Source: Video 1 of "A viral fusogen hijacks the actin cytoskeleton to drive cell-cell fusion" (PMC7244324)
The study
The authors transiently express p14, a small single-pass transmembrane protein of reptilian orthoreovirus with a very short ectodomain, in cultured human HEK293T cells. They study what it does to the cells and their neighbours, and test the part played by its cytoplasmic tail and by host cell components.

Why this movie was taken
It is part of the basic description of cells expressing wild-type (WT) p14, with no drug treatment mentioned. Because expression is by transient transfection, not every cell need express p14. It is a single-panel, phase contrast timelapse; there is no fluorescent channel, so expressing and non-expressing cells are not marked. The clock at top left runs from 0 to 1110 min (18.5 h); the file has about 38 distinct frames, which suggests about 30 min between them. How long after transfection 0 min falls is not stated. No scale is given.

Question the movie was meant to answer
How, if at all, do the shape, size and arrangement of the cells change over time in a culture expressing WT p14?

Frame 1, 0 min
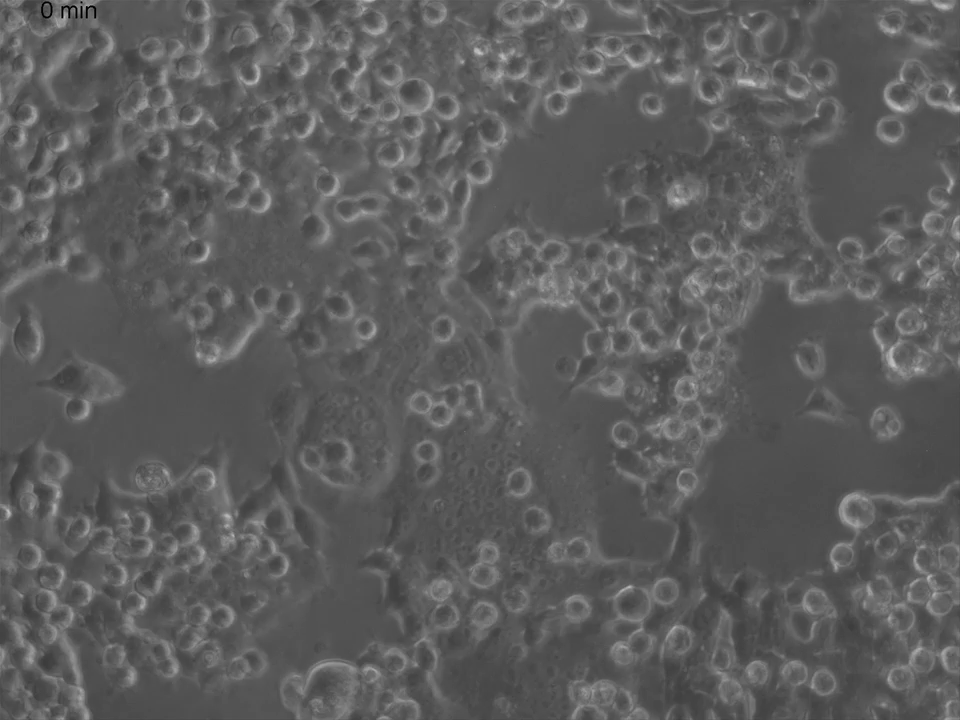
HEK293T cells are adherent epithelial-like cells that normally stay mononucleate, because hydration forces and the crowded glycoproteins of the cell surface keep neighbouring plasma membranes from merging. The transfected cells make p14, which reoviruses of this group use not to enter cells but to spread between them. In other work it reaches the plasma membrane and fuses its host to neighbours, which need not express it, producing multinucleate syncytia. Its ectodomain is too short to bridge the usual gap between cells, so the cytoplasmic tail and the host machinery it recruits, perhaps actin pushing the membranes together, are natural suspects. The movie asks how the culture remodels as p14 acts.

Fusion has probably already begun by 0 min. In the central, lower part of the culture, a broad, thin sheet holds dozens of small round profiles, probably nuclei and nucleoli, with no cell borders resolved between them, and a rounded, flattened body beside it has similar contents. Smooth concave edges spanning cell-free gaps suggest large cells under tension. Many compact, phase-bright single cells remain, in clusters or lying on the sheets, alongside a few isolated spread cells, so much of the population is still unfused. Without a membrane or nuclear marker, tightly apposed flat cells cannot be fully excluded, and p14 expressers cannot be identified.

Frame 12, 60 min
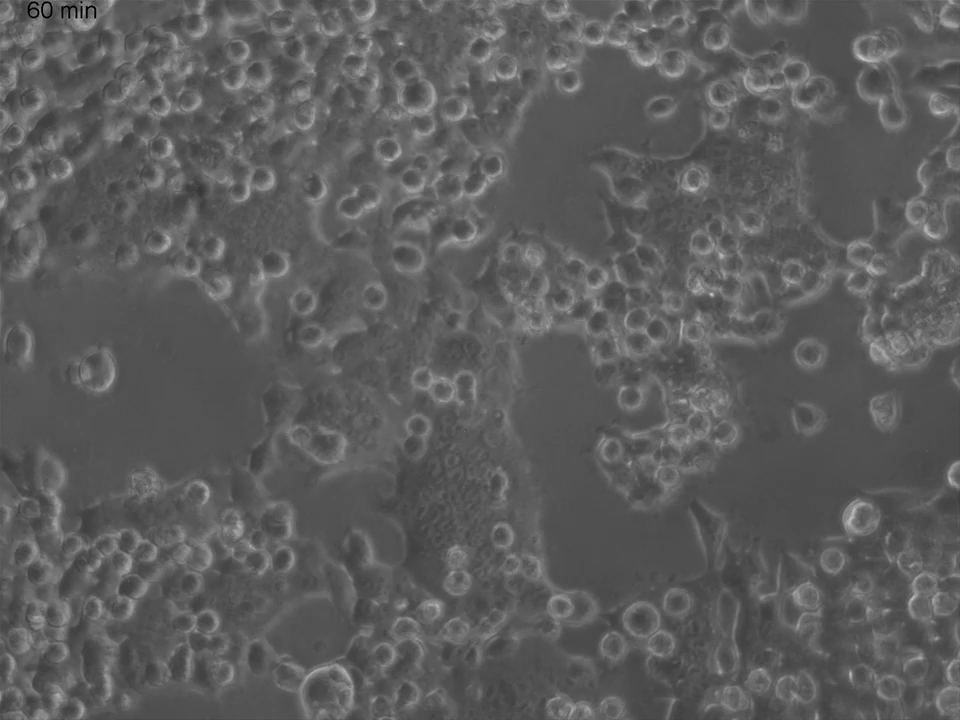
The large central body now behaves as one mechanical unit, which strengthens the case that it is a syncytium. Its thin margin withdraws progressively over the hour, widening the cell-free gap beside it, while its nucleus-like profiles draw into a denser patch with still no borders between them. The smooth, taut edge suggests actomyosin tension across a shared cortex, outpulling adhesions at the rim. Nuclear crowding could follow from this shrinkage alone, although in other syncytia microtubule motors also gather nuclei.

Growth by fusion is less clear. At the far right, a clump that was already part granular mass and part round cells draws in behind a smoother outline; fewer round cells stand out, but some are still discrete at its edge, so this may be new merging or only tighter compaction. The small group and pair of round cells on the central syncytium also remain discrete, so apparent overlap alone has not led to fusion within an hour. They may lack close membrane apposition, but phase contrast cannot show this.

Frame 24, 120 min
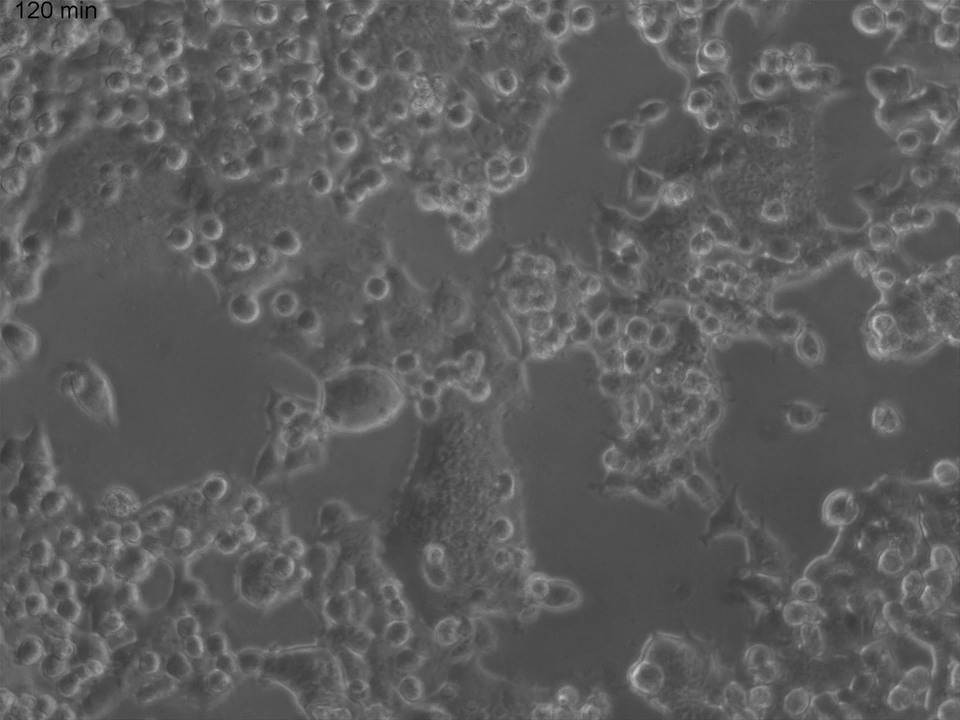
Contraction and loss of adhesion now dominate, and they turn spread multinucleate sheets into compact bodies. The flattened, probably multinucleate body beside the central syncytium pulls in its margins, first becoming a tapered mass and then a smooth ovoid still tethered to neighbouring cells. Its internal profiles blur as it thickens. Cortical actomyosin tension outpulling weakened adhesions would explain this, though neither is visible here. The central syncytium also narrows, keeping its packed nucleus-like profiles.

The same pull probably breaks the culture apart. The bridge between the upper-left sheet and the central cell cluster parts, and cells withdraw at the lower edge, so separate gaps join. An isolated cell at left, by contrast, goes from round to spread and elongated, arguing against general detachment or death.

New fusion remains unproven: the central cluster tightens with round profiles still distinct, and most round cells on the central syncytium stay discrete.

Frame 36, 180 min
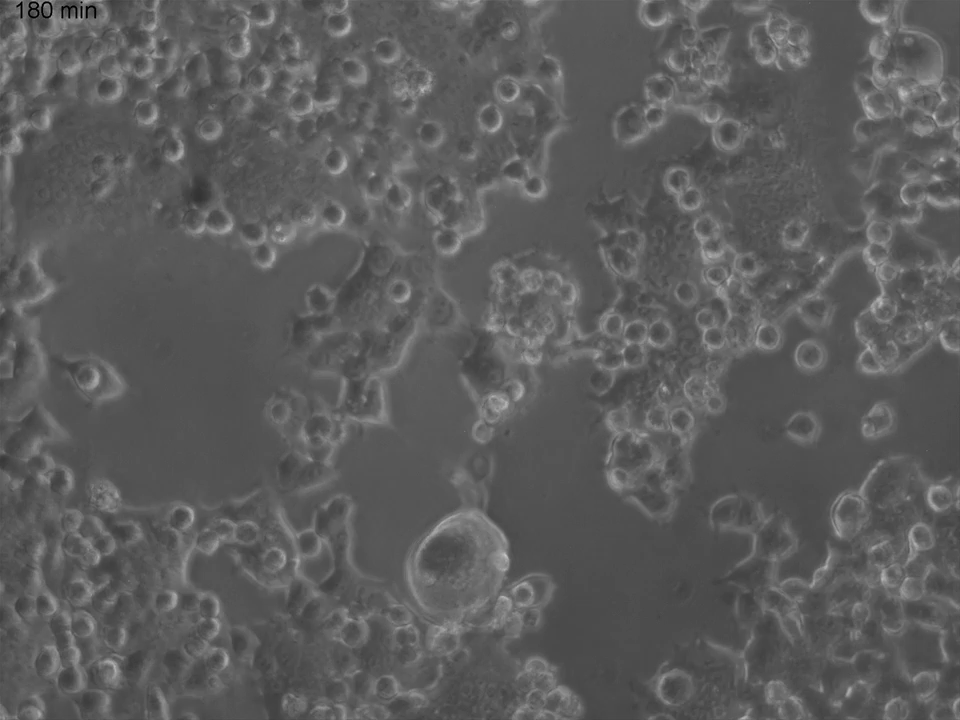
The central syncytium gives up its spread shape and rounds into a sphere, as the smaller body beside it had begun to do. By 150 min it is a taut teardrop with refractile edges, drawn out at a neck toward the cell cluster above; by 180 min only a thin remnant of that attachment remains. Once its adhesions yield, cortical tension probably drives the whole shared cytoplasm toward minimal surface. Its nucleus-like profiles blur into a dense, off-centre mass beside a clearer rim, consistent with nuclei gathering as the body thickens. The smooth outline shows no widespread blebbing, but osmotic swelling could contribute to the rounding.

The neighbouring ovoid is gone by 150 min, leaving branched strands that connect to the syncytium's neck. It may have fused with the syncytium, detached or collapsed; the frames do not decide. Another smooth, rounded body appears at the upper right, while isolated cells stay attached, so rounding is selective.

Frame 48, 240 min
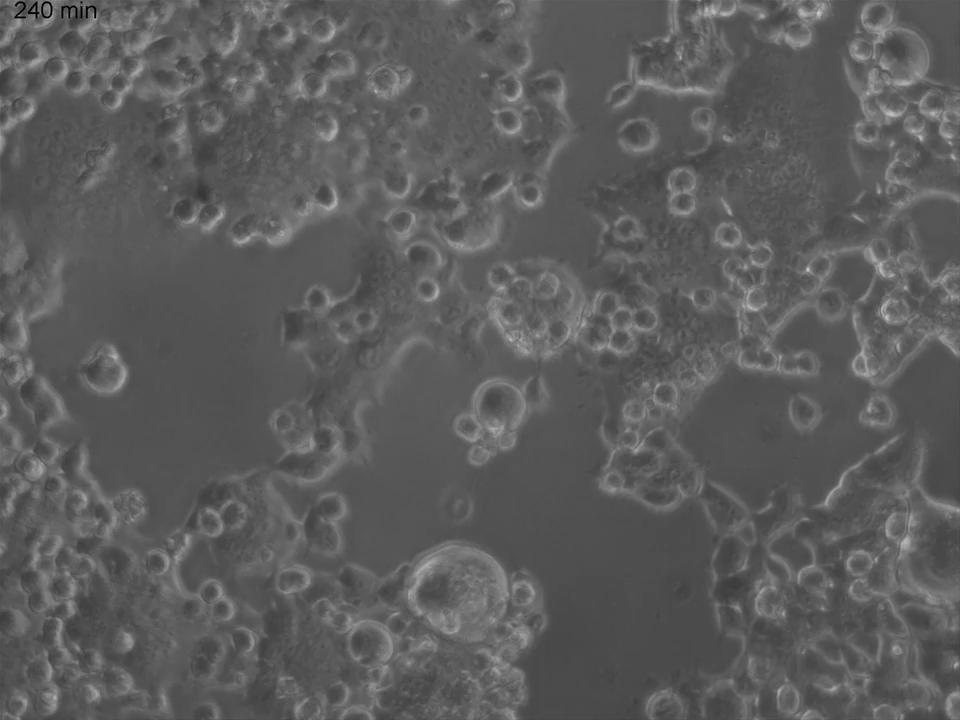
Rounding now spreads to more bodies, so it looks like a common fate of fused cells here. Below the central cluster, a dark, tapered body stays spread until 210 min, then snaps into a smooth sphere by 240 min, with small round cells still stuck to it. That late, fast step suggests adhesions hold against cortical tension and then give way. A second sphere forms beside the large one, and broad, smooth-edged bodies appear at the right margin, too large for ordinary single HEK293T cells and probably syncytia. In other work, 293 cells fused by p14 also lift off and become large spheres, which control-infected cells do not (PMC4795661).

The large sphere is about 3.5 times the diameter of a single round cell, so if both are near-spherical it holds some 40 cell volumes. It loses its remaining tether yet keeps its size and outline, so rounding does not mean prompt lysis. The upper-right sheet stays flat and packed with nucleus-like profiles, while fewer round cells lie over it; they may have fused or moved. Bridges also re-form toward the lower-right cells.

The isolated cell at left has rounded too, with a smaller round cell still riding on it. It could be entering mitosis, but it is wider than most single round cells and may be a small syncytium.

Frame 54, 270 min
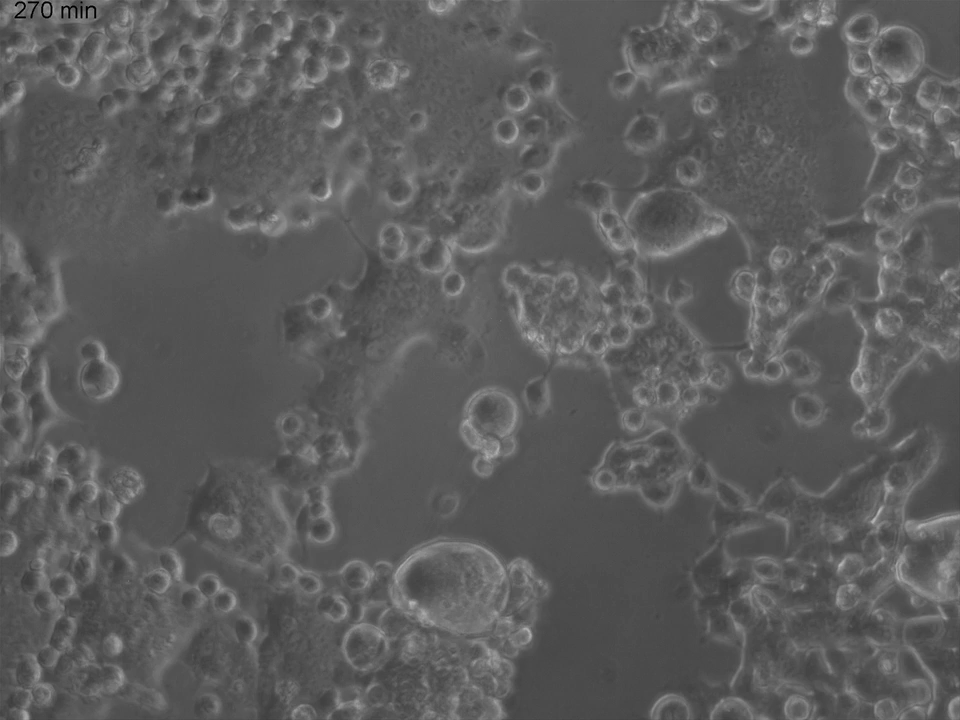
The upper-right sheet now follows the other fused bodies and contracts, but it comes apart in pieces. Within 30 min its left portion pulls in and becomes a thick, smooth, lemon-shaped body with a taut refractile edge, still tethered at both ends. A cell-free gap opens below it, crossed by a thin strand, while the remaining pieces stay flat and granular with straight or concave edges. Cortical tension probably outpulled adhesions in one portion first. This splitting revises my picture of one continuous sheet: it was probably several abutting syncytia, although one could have torn.

Fusion has a better candidate at lower left, where two round cells on a spread body vanish as distinct cells, leaving a folded bright profile inside it; detachment remains possible. In the central cluster, round outlines give way to a granular mass, consistent with merging or compaction.

The large rounded syncytium widens to an oval as the tapered body beside it disappears; it may have absorbed that body or simply been deformed. It still shows no lysis.

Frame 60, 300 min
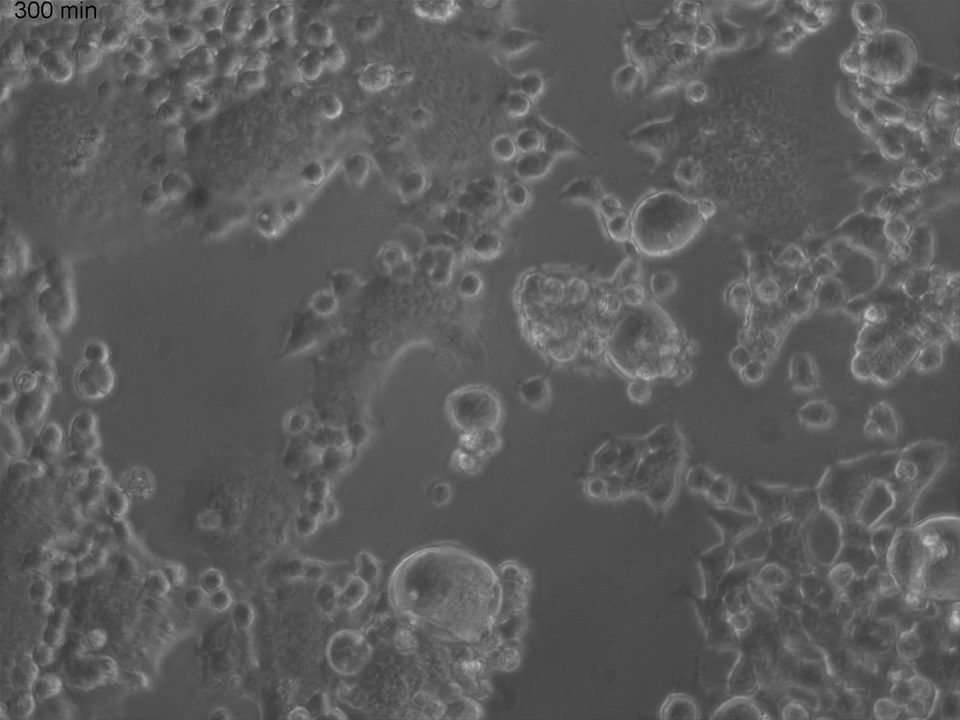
Another probable syncytium goes through the spread-to-rounded switch. The granular right-hand part of the central cluster, flat and studded with round cells at 270 min, is by 300 min a thick, smooth ovoid whose internal profiles have blurred. It has lost its strands to the bodies below and to the right, so its adhesions probably yielded to cortical tension, although fusion with some of those round cells could also have added to it. The adjoining left part keeps distinct round profiles. The lemon-shaped body likewise loses its long tether and shortens.

Contact made by a spread body is also undone. The tapered fused body at right, whose tip touched a small cell at 270 min, pulls back into a blunt mass and leaves that cell behind. The cell was already separate at 240 min, so it met the syncytium for up to an hour without joining it. At lower right, the sheet opens smooth, rounded gaps, as expected of a tense network losing attachments.

The upper-right sheet remains flat, so fused bodies round asynchronously. In my lower-left fusion candidate, the folded profile is gone but a small round one lies near the edge, leaving fusion there unresolved.

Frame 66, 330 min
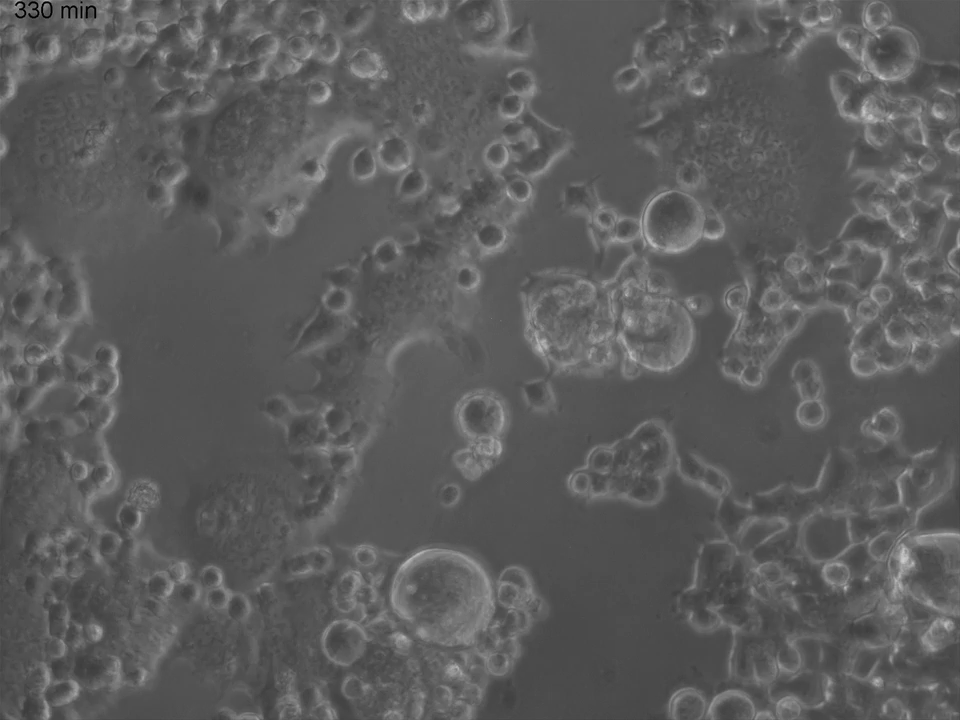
The lemon-shaped syncytium completes its rounding: its tapered ends are gone and it is now a smooth sphere, still touched by small round cells that have not visibly joined it. The large lower syncytium also returns from oval to nearly spherical. That recovery suggests a fluid body under cortical tension, which springs back once whatever was stretching it lets go, and it still shows no lysis.

The left part of the central cluster gives a better fusion candidate. Its distinct round profiles give way to broad, folded contours, as expected if several cells merged, although compaction or a focus change could do the same. A border with the rounded right-hand body persists, so the two have probably not fused.

Tension also reshapes flatter cells. The isolated group at centre right loses its pointed corners and becomes a compact, lobed mass, and the lower-right sheet's gaps change shape, one widening and rounding. At upper left, a flat sheet withdraws behind a smooth concave edge, leaving round cells beside it. The upper-right sheet stays spread.

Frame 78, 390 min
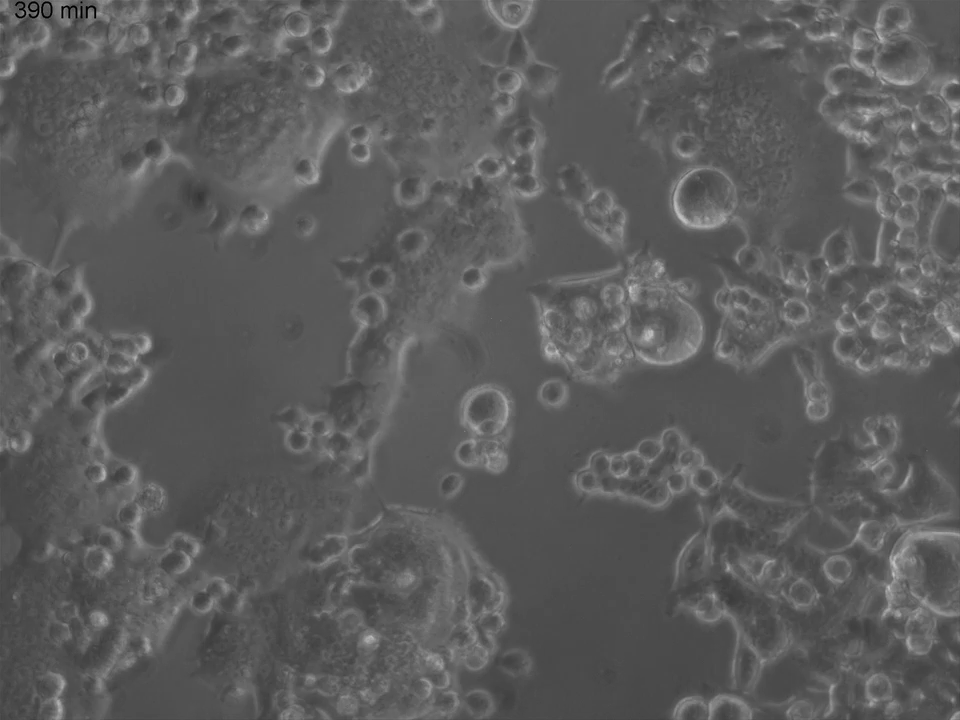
The large lower syncytium reverses its rounding, so the spherical state is not terminal here. By 360 min its smooth outline has crumpled into a lobed, granular mass; by 390 min this area holds a broad, flatter body with a thin, smooth margin and curved ridges along one side. Such a margin suggests re-adhesion and spreading rather than death. The smaller sphere beside it is also no longer distinct, so the syncytium may have fused with neighbours, which would add membrane and cytoplasm. A release of cortical tension or a collapse followed by re-spreading could look similar, and the frames do not show which.

Two other groups weaken the case for fusion. In the left part of the central cluster, round profiles reappear, so the folded contours I read as merging at 330 min were probably compaction or a focus effect. The isolated lobed mass at centre right likewise opens into distinct round cells. The upper sphere now lies against the still-flat upper-right sheet without visibly merging.

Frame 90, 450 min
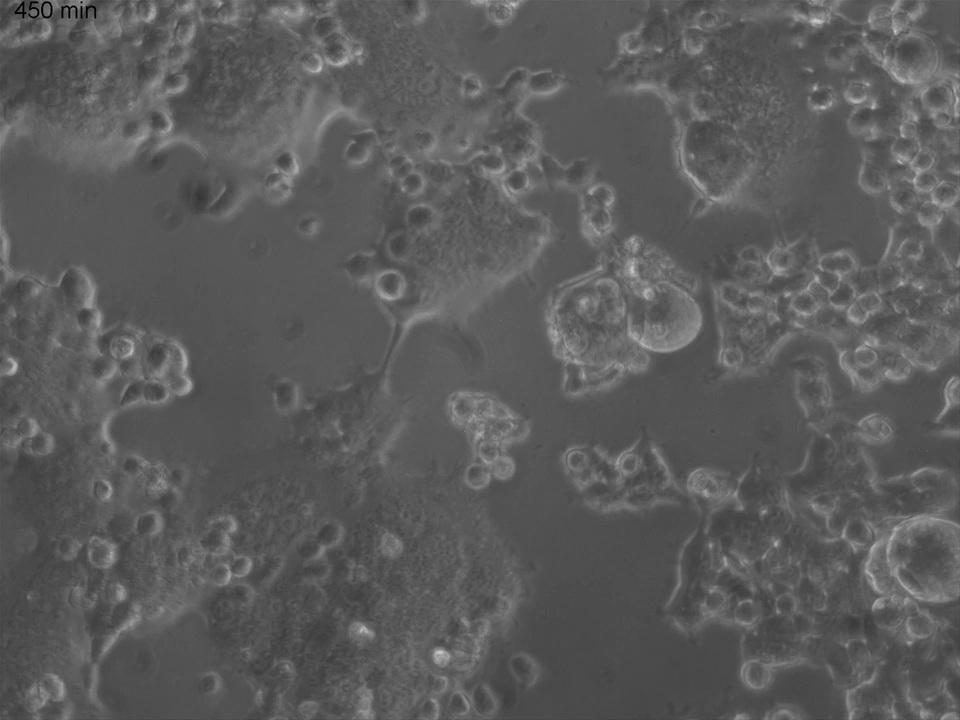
Rounding again proves reversible: rounded syncytia flatten back into multinucleate sheets. The large lower syncytium loses its curved ridges by 420 min, and by 450 min it is a broad, thin sheet densely stippled with nucleus-like profiles. Such orderly spreading argues for renewed adhesion and relaxed cortical tension rather than death. It grades without a clear border into the granular area at its lower left, where fusion may add to it, but a row of round cells along a seam still divides it from the granular sheet at its upper left.

The upper sphere stays round at 420 min, then within 30 min flattens into a lobe against the edge of the upper-right sheet. Its outer rim runs into the sheet's margin but stays taut and bright, and its dense contents still stand apart from the sheet, so flattening is clear and merging is not. It lay against that sheet for about an hour first, so contact alone was not enough.

The sphere below the central cluster, smooth since 240 min, collapses by 420 min into a lobed, granular clump among its attached round cells, much as the large one crumpled before spreading. Elsewhere tension persists: the band linking the upper and lower sheets thins to a strand as its upper part draws into a compact, granular body. In the central cluster, the border with the rounded right-hand body remains.

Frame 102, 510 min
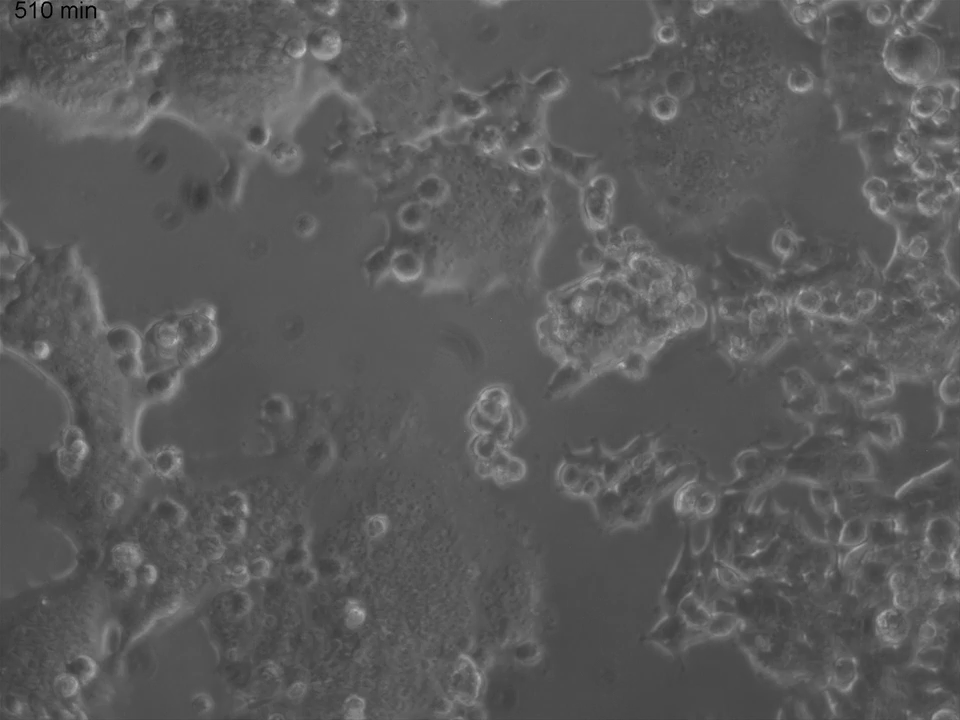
Rounded syncytia keep reverting to spread sheets. The former upper sphere loses its rim by 480 min, and by 510 min it is a thin, stippled field continuous with the upper-right sheet. No border shows between the two, so fusion is likely, but their nucleus-like profiles still form two fields with a paler band between them; flattening alone could also hide a border.

The large sphere at the lower right margin disappears by 480 min, leaving a lumpy, granular area that looks flatter by 510 min. The central cluster's rounded half holds its shape until 480 min, then gives way to a knobbly mass with no clear dividing border. The large lower syncytium crumpled similarly before respreading, so these bodies probably lose cortical tension abruptly; fusion or local rupture remains possible.

Tension persists elsewhere. The strand between the upper and lower sheets parts by 480 min, and the upper one's tapered corner retracts. At far left, a smooth-edged gap opens and enlarges, leaving the sheet as a narrower band.

